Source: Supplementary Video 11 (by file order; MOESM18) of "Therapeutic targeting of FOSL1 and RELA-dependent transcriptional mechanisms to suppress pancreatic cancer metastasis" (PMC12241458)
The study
The authors treat human pancreatic ductal adenocarcinoma cell lines with the growth factor EGF, the inflammatory cytokine TNFα, or both, and use automated single-cell tracking, with gene expression and chromatin assays, to ask how the two signals affect migration.

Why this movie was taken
It is the untreated reference for one of several additional cell lines. HPAFII cells received vehicle only; a companion movie shows HPAFII cells with TNFα and EGF. Single panel: grey-to-white signal on black, with coloured outlines and lines overlaid by the tracking software. The colours appear to tell tracked objects apart rather than report a marker; the text available does not name the fluorescent label. There are 145 frames. The paper gives imaging every 15 min over 48 h for another line (AsPC-1); 145 frames at 15 min would span only 36 h, so the interval here is uncertain. No clock or scale bar is visible; the magnification is given (×10) only for AsPC-1.

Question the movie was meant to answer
How much, and in what manner, do HPAFII cells move without added EGF or TNFα?

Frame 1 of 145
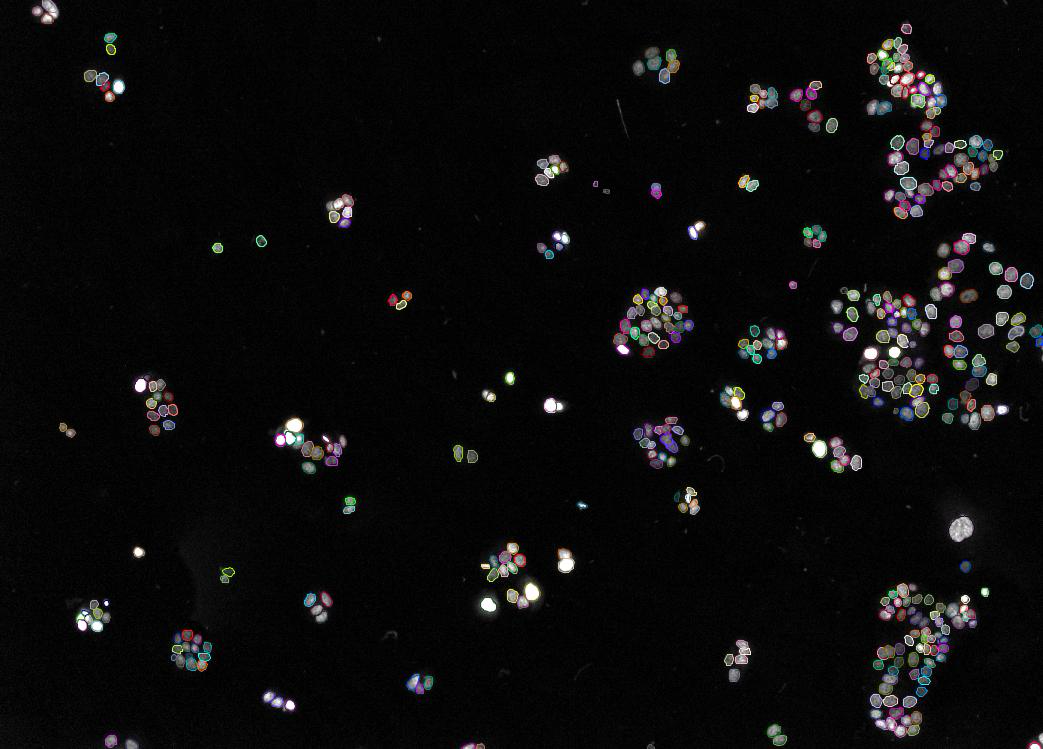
HPAFII cells are human pancreatic cancer cells that remain strongly epithelial. In other work they hold to their neighbours through E-cadherin junctions and grow as cohesive islands, even though they carry mutant KRAS. The label is not named, but the separate, smooth ovals suggest that it marks nuclei, so cell bodies, contacts and protrusions are probably invisible here and movement must be read from nuclear position.

EGF normally acts through its receptor on ERK, PI3K and the actin machinery to promote protrusion and loosen junctions, while TNFα acts largely through NF-κB to change transcription. With neither added, this culture shows the motility the cells generate by themselves, including any drive from serum or from factors they secrete.

At the start the cells are already sorted into islands, from pairs and small groups to patches of dozens, with few singles and much open space between them. Room to spread is therefore not limiting for most islands. Within the larger patches nuclei lie close but distinct, as expected of an adherent epithelial sheet. Scattered small, very bright nuclei probably have condensed chromatin, from either mitosis or death, which one frame cannot separate. One solitary, greatly enlarged nucleus probably belongs to a polyploid cell. Migration cannot yet be judged.

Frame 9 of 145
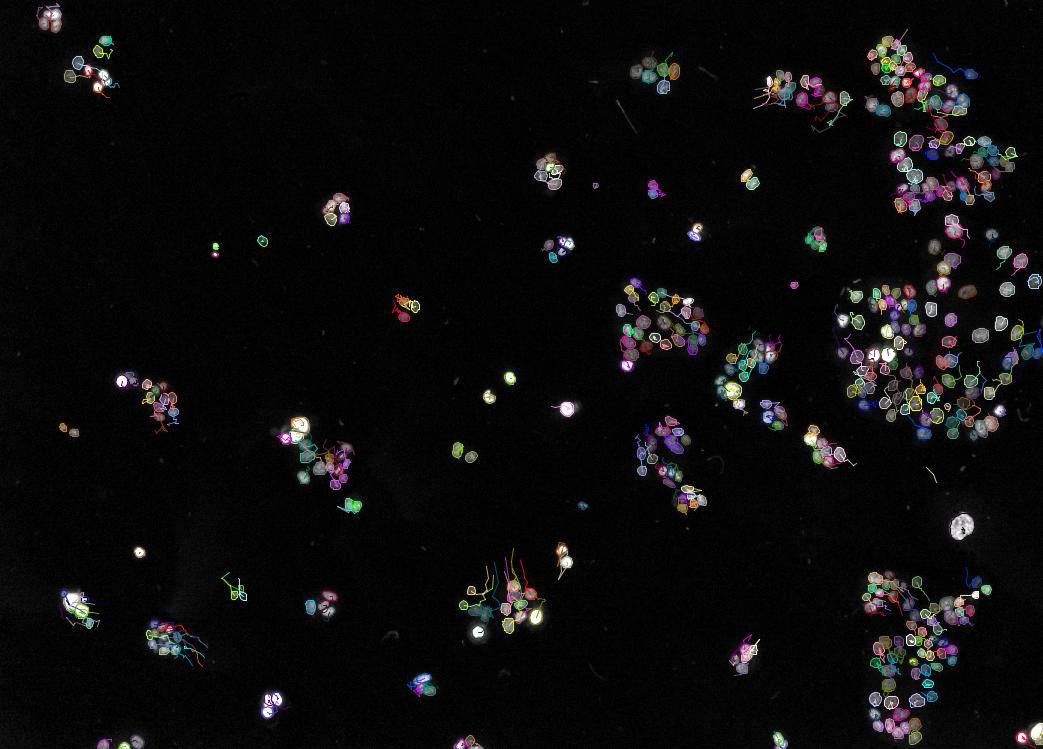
Untreated HPAFII cells are already motile, and they move mainly as islands. Near the bottom centre, one island's nuclei leave nearly parallel tracks two to three nuclear diameters long. The compact lower-left island also shifts as a unit, in a different direction. These differing headings, beside almost stationary pairs and the nearly fixed giant nucleus, argue against stage drift. Shared direction within an island suggests that cell-cell junctions transmit traction between neighbours, though neither junctions nor protrusions are visible.

Islands also meet: two near the upper right close their gap, as do two pairs in the centre-right, where one island stretches toward its neighbour. Whether these contacts become stable junctions is unknown. The round central island loosens as its nuclei spread apart, probably through cell flattening. Tracks in the large patches are shorter and more varied, suggesting local rearrangement. Near the left, one solitary nucleus has just given way to two small bodies, consistent with division but possibly fragmentation.

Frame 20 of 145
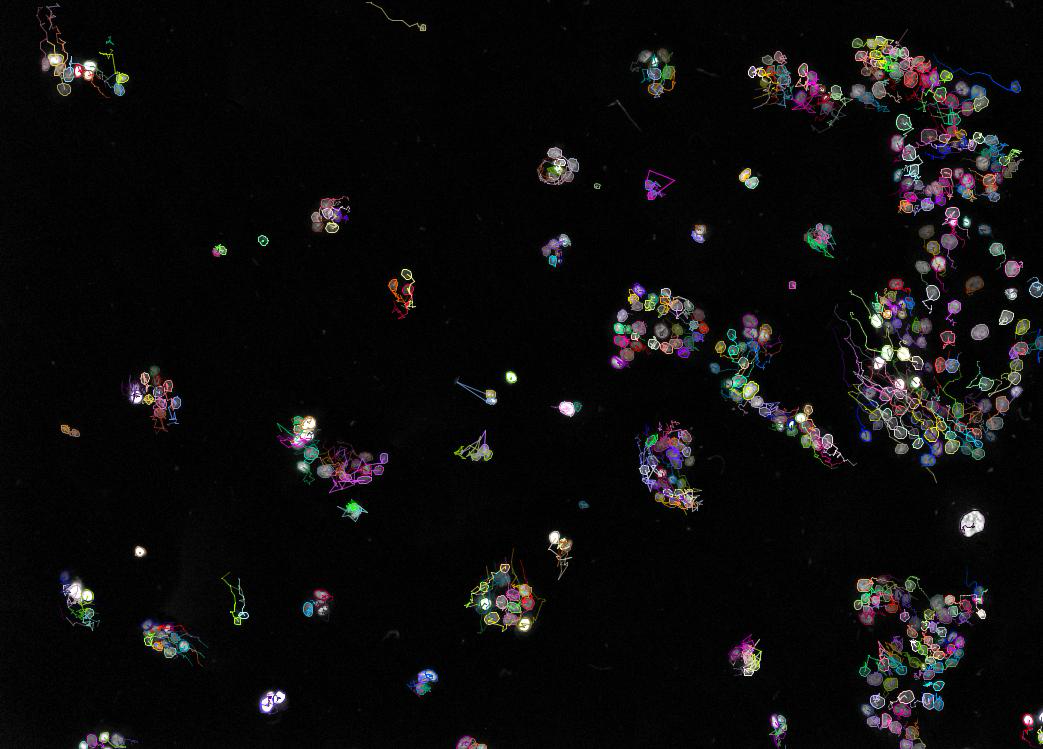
Without added EGF or TNFα, HPAFII cells are now migrating as a coordinated stream inside a large patch. Along the left margin of the big right-hand patch, nuclei travel several diameters downward and slightly inward on nearly parallel tracks, while the larger, widely spaced nuclei on its far side move much less. The margin therefore retreats as cells flow along it. Traction from cells ahead, actomyosin contraction of the free edge, or both could drive this, with junctions probably coupling neighbours.

Islands are also joining. The top-left group moves down into its neighbour, and the centre-right groups now form a continuous chain. These persistent contacts suggest adhesion. The bottom-centre island has stopped advancing and become more compact, so directional persistence can be short-lived.

Not all movement is collective: a lone cell enters at the top, and another moves steadily away from the upper-right patch. The abrupt straight segments on small central groups are probably tracker linking errors, not sprints.

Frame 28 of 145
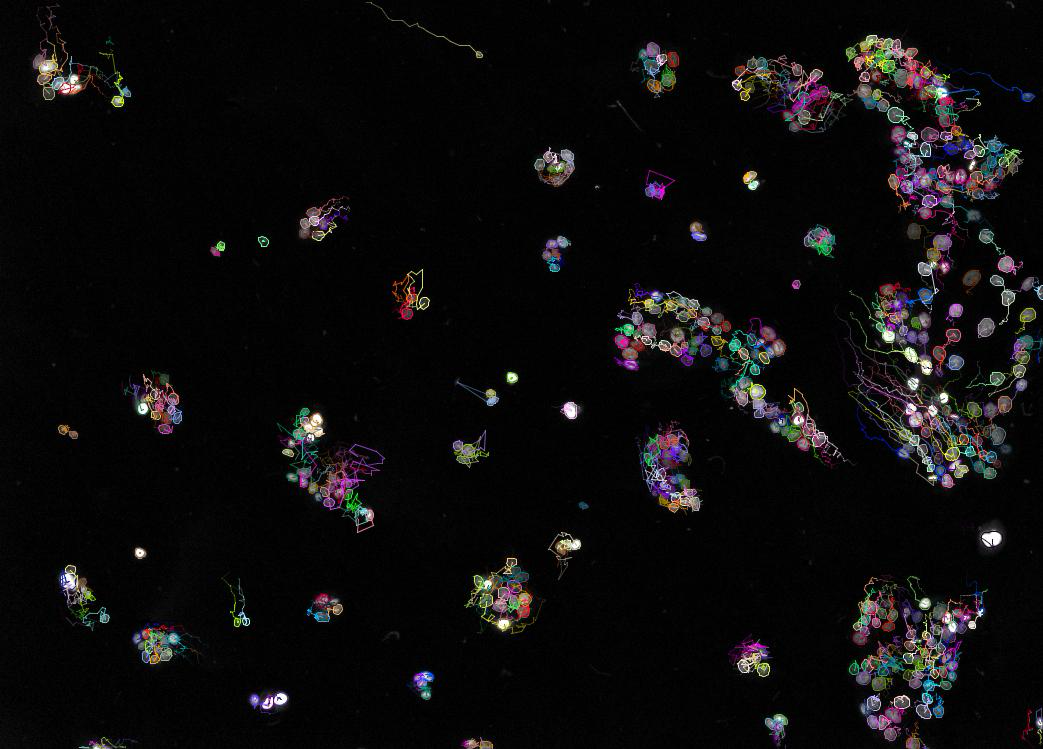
The stream in the large right-hand patch persists: its nuclei continue downward and inward on roughly parallel tracks, and the lower front advances while the trailing left margin retreats. Direction kept this long without added EGF or TNFα suggests sustained polarity shared through junctions, perhaps with front cells pulling those behind.

Islands keep joining. The rounded central island now meets the chain beside it in one continuous arch. The chain's far tip keeps drawing back along its own tracks, but it has done so since the first frames and moves only about half a nuclear diameter in this interval. The new contact therefore need not be what pulls it; contraction within the chain is at least as likely. On the left, an island extends down to a small neighbouring group and the two become continuous.

The lone cell at the top travels about five nuclear diameters on a nearly straight path, outpacing most grouped cells, so untreated motility is not only collective. The giant nucleus is no longer nearly fixed: it shifts toward the lower right and becomes smaller, rounder and brighter. Its cell may be rounding up, entering mitosis or dying; a later split or fragmentation would decide.

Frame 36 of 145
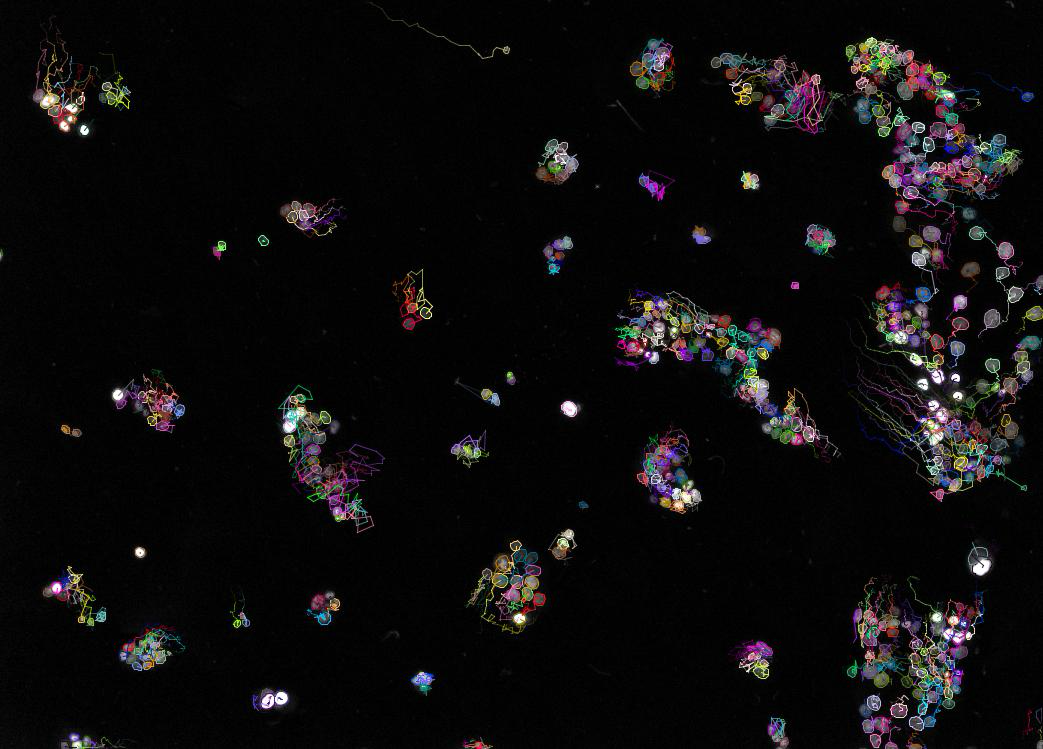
Untreated HPAFII islands are now contracting as well as migrating, and a second patch has begun to stream. In the lower-right patch, nuclei along the upper edge travel down in near-parallel while those on its right side draw inward, so coordinated flow is not peculiar to the patch above.

In that upper patch the left margin keeps retreating. Nuclei packed along both withdrawing edges stay very bright over many frames. This fits cells crowding, rounding and becoming taller better than synchronous mitosis, although death of some remains possible.

The arched chain pulls in from both ends, which supports tension transmitted across its joined islands, probably by actomyosin acting through junctions. By contrast, the bottom-centre island extends upward.

The lone top cell advances less than before and turns, so its straight course was temporary. The giant nucleus remains bright and shifts downward without a clear split, leaving prolonged mitosis, rounding or death unresolved.

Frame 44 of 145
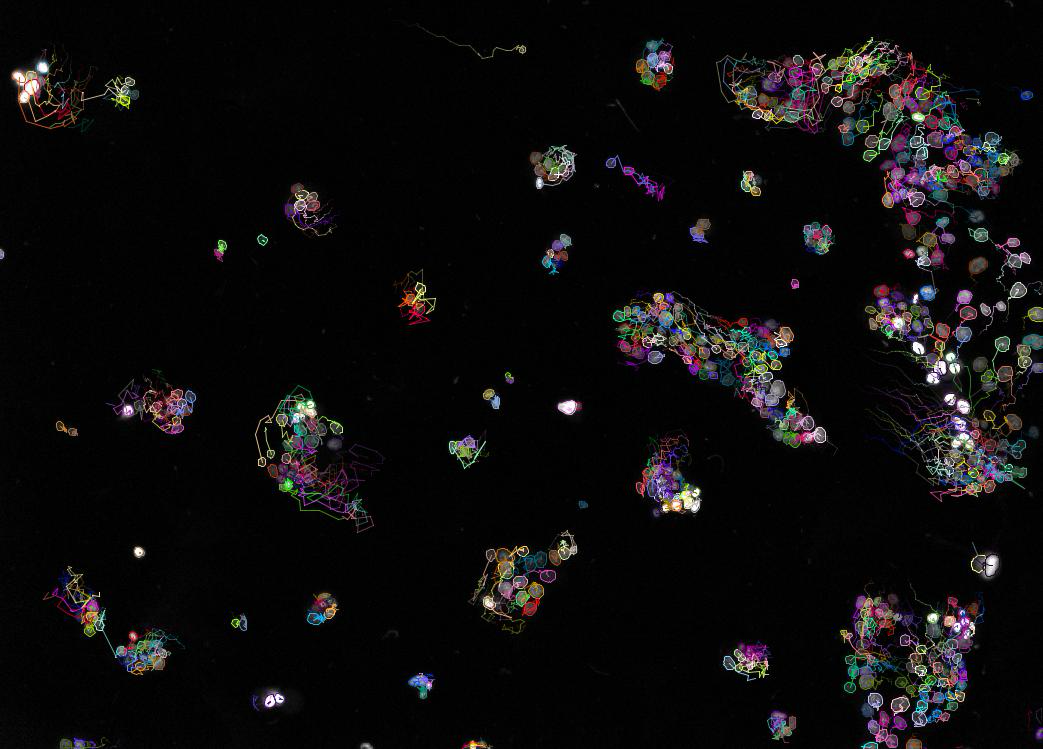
Untreated HPAFII cells are dividing as well as migrating. In the sparse right side of the large patch, a broad nucleus becomes textured, condenses into a bright bar and then gives two smaller nuclei within a few frames. Another pair forms just above it. This sequence fits chromosome condensation, metaphase and separation, so some brief bright nuclei are mitotic. The persistently bright ones along the withdrawing margin still fit crowding or rounding better.

Proliferation adds cells, but island shape still changes mainly through movement. The two upper-right islands now form a continuous arch, and the bottom-centre island reaches the small group above it. In the large streaming patch, the left margin keeps moving inward while the lower front barely advances, so the flow is now mostly compaction. The top-left group reverses, travelling up and outward in arcs as its bright nuclei cluster, perhaps because cell-cell tension now outweighs adhesion to the substrate.

The lone top cell moves little, and the giant nucleus stays bright without a clear split.

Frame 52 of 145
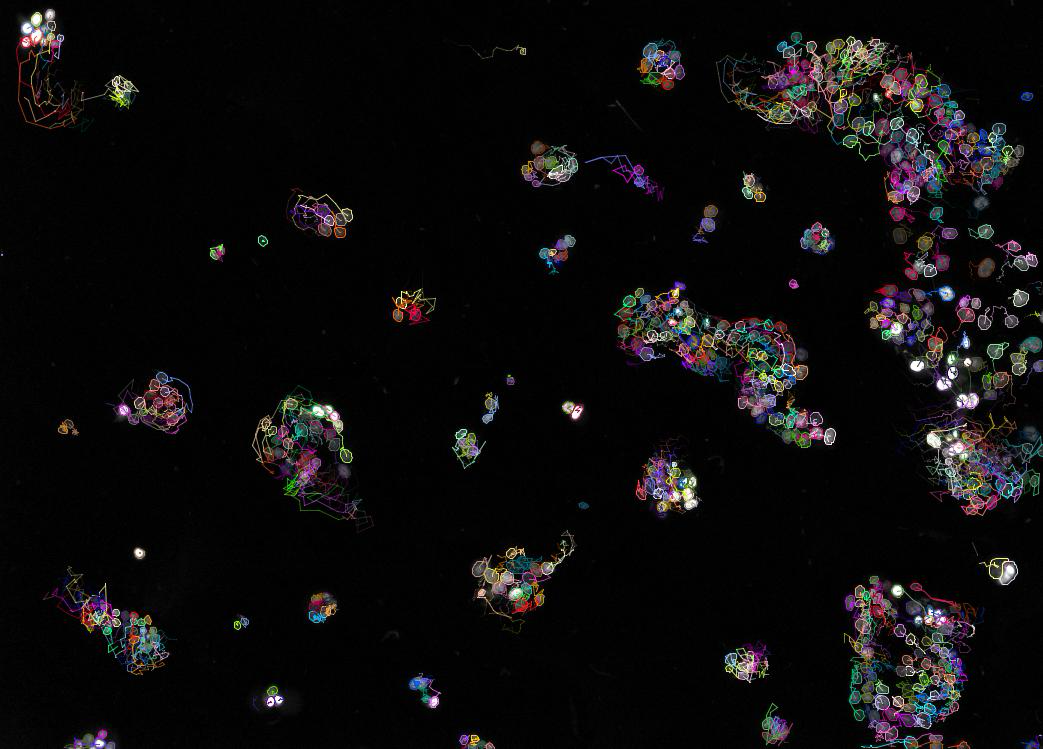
Several untreated islands now rotate, so motion can be collective without carrying the whole group far. In the left-central island, bright nuclei sweep clockwise from the top over to the right edge, leaving curved tracks, and nuclei at the elbow of the arched chain follow similar arcs. The round island farther left turns the opposite way, its rim nuclei passing from the right side over the top to the left, and the island below the elbow also carries its bright nuclei anticlockwise, from the bottom up its right side. Opposite senses at one time exclude stage rotation. In colonies of another epithelial line, small round clusters likewise rotate with clockwise and anticlockwise turning equally likely (PMC9943890); junctional coupling of neighbouring cells' polarity is probably the mechanism here.

Tension remains important. In the large streaming patch, the bright chain persists at first, then its lower nuclei shift abruptly outward and a gap opens below the upper group. The lower cells gather into a rounder cluster, as if a strained link had yielded, though tracking cannot show a junction breaking. Elsewhere, the bottom-centre island draws its extended tip back in, the two lower-left groups become continuous, and another nucleus in the sparse region condenses and divides.

The giant nucleus re-expands and changes shape without a clear split, weakening simple mitosis as an explanation.

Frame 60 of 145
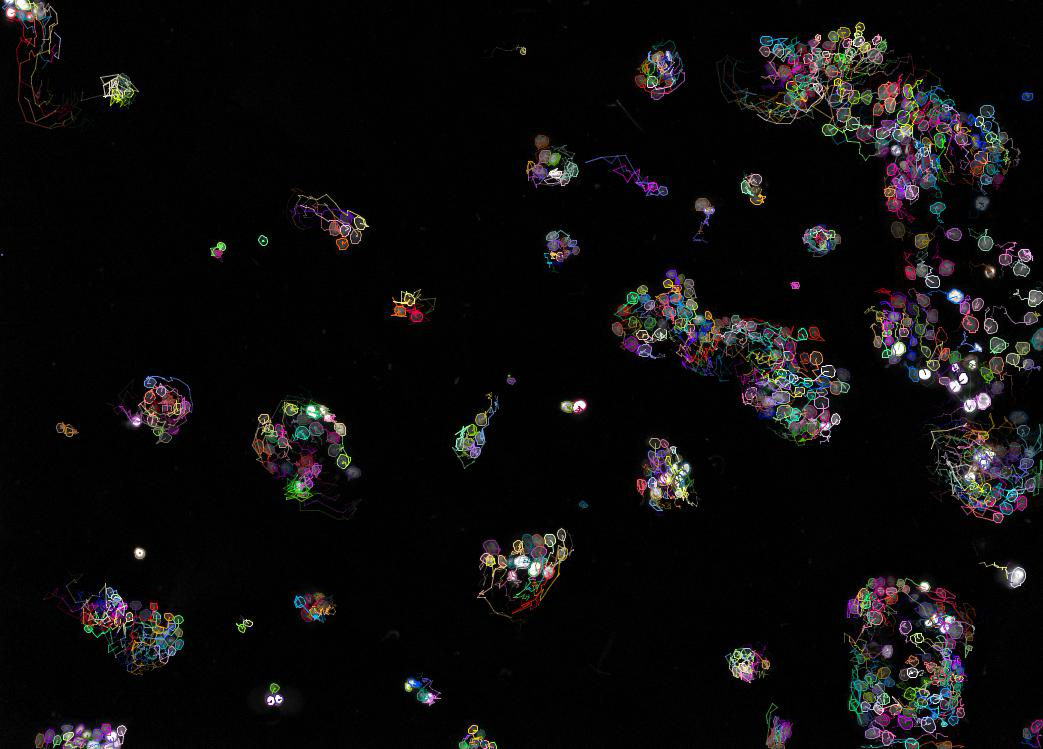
Without added EGF or TNFα, the HPAFII islands keep reshaping mainly by internal flow. In the arched chain, cells on the outer side of the lower limb push outward while its tip stays nearly put, so the thin arm thickens into a rounded lobe. That fits junctional tension minimising the free edge, probably with edge cells crawling outward. The left-central island pulls in its lower tail, and the bottom-centre island's lower edge withdraws as nuclei arc up its right side. The lower-right patch has reversed its contraction: its upper edge is back up and its cells lie in a ring around a sparse centre.

Below the gap in the streaming patch, the lower cluster rounds further and its bright nuclei move inward. The gap persists, supporting lasting separation, while the upper chain stays bright. In the sparse region above, one broad nucleus abruptly condenses in the last frame, probably entering mitosis. Another, already a narrow bright bar when the interval opens, keeps that form throughout, which suggests a slow or stalled metaphase.

The giant nucleus shrinks and brightens again after re-expanding, which suggests fluctuating cell rounding rather than one mitosis, although an abnormal mitosis or slow death remains possible. The top-left group continues out of view.

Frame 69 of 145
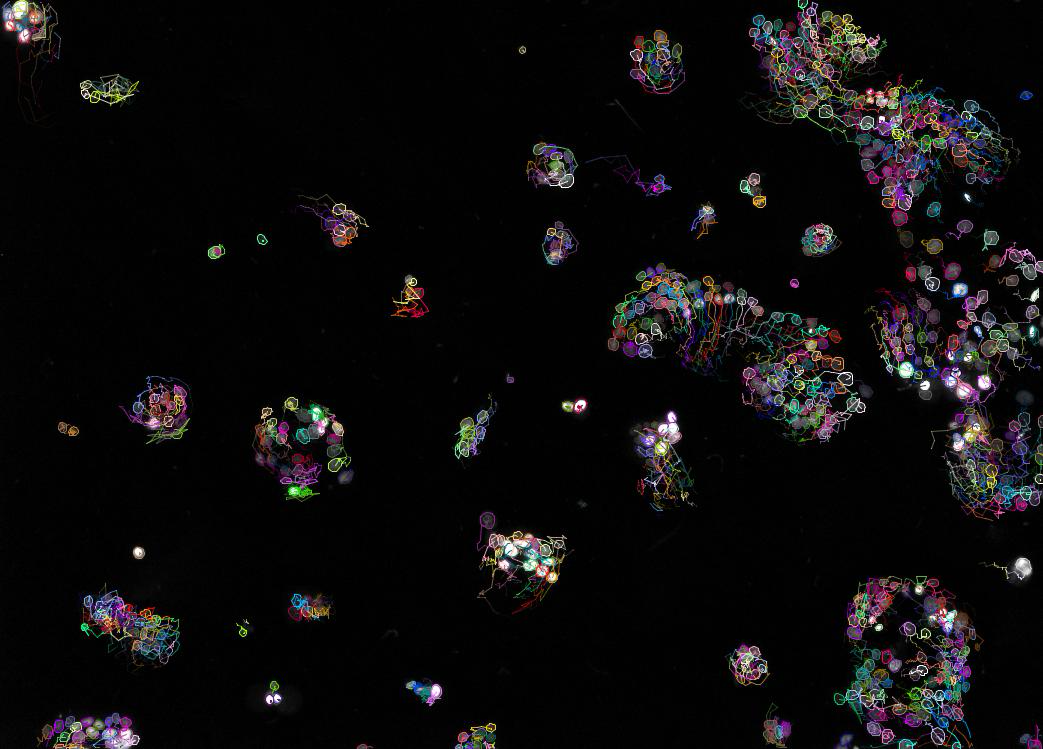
Untreated HPAFII cells now flow sideways across the arched chain. Nuclei in its bridge move upward on almost parallel tracks over several frames and line up along the upper edge, so the lower edge hollows into a deep notch and the bridge thins. The right lobe stays broad. Cells probably crawl toward the outer free edge while junctions keep them in register, though contraction of that edge could also contribute.

The small island below the chain moves the same way, drawing up its lower cells as its nuclei become brighter and more crowded. In the bottom-centre island, one nucleus advances beyond the upper edge, perhaps a leader cell. The upper-right patch spreads at its upper left but withdraws at its far right.

In the streaming patch, upper cells of the lower cluster approach the bright chain, narrowing the gap and weakening the idea of lasting separation. Division is frequent in the sparse region nearby. The nucleus that condensed at frame 60 forms a bar and separates into two within two frames, and a neighbour goes from bar to pair at frames 62 and 63. The older bar is still undivided after some 17 frames, so its mitosis is delayed by comparison, probably by spindle-checkpoint arrest. The giant nucleus still has not split.

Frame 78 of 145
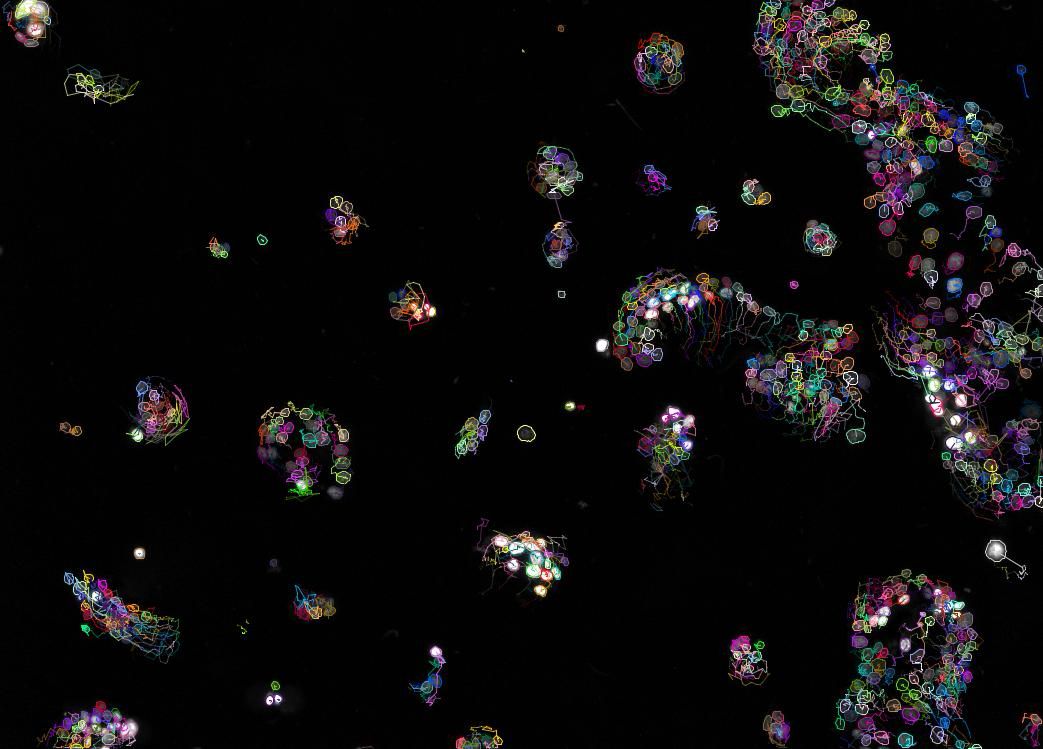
The HPAFII streaming patch closes its gap, so the earlier suggestion of lasting separation was wrong. The upper cells flow down and inward, the bright chain swings from across the patch to run along its left edge, and it joins the lower cluster over several frames. Crowded, bright nuclei now line one continuous concave margin, which fits a contractile actomyosin cable pulling edge cells together, though actin is not visible.

The arched chain shows a similar pattern: its upward flow slows, and nuclei brighten in a row behind its upper edge, probably because cells are becoming compact and taller. The lower-left island instead migrates, its nuclei streaming up and outward on parallel tracks as its trailing end empties.

In the last frame the giant nucleus jumps more than its own diameter and isolated nuclei appear in open space, while islands stay put. These are probably loosely attached cells being displaced, not crawling; weak attachment would fit the giant cell's repeated rounding.

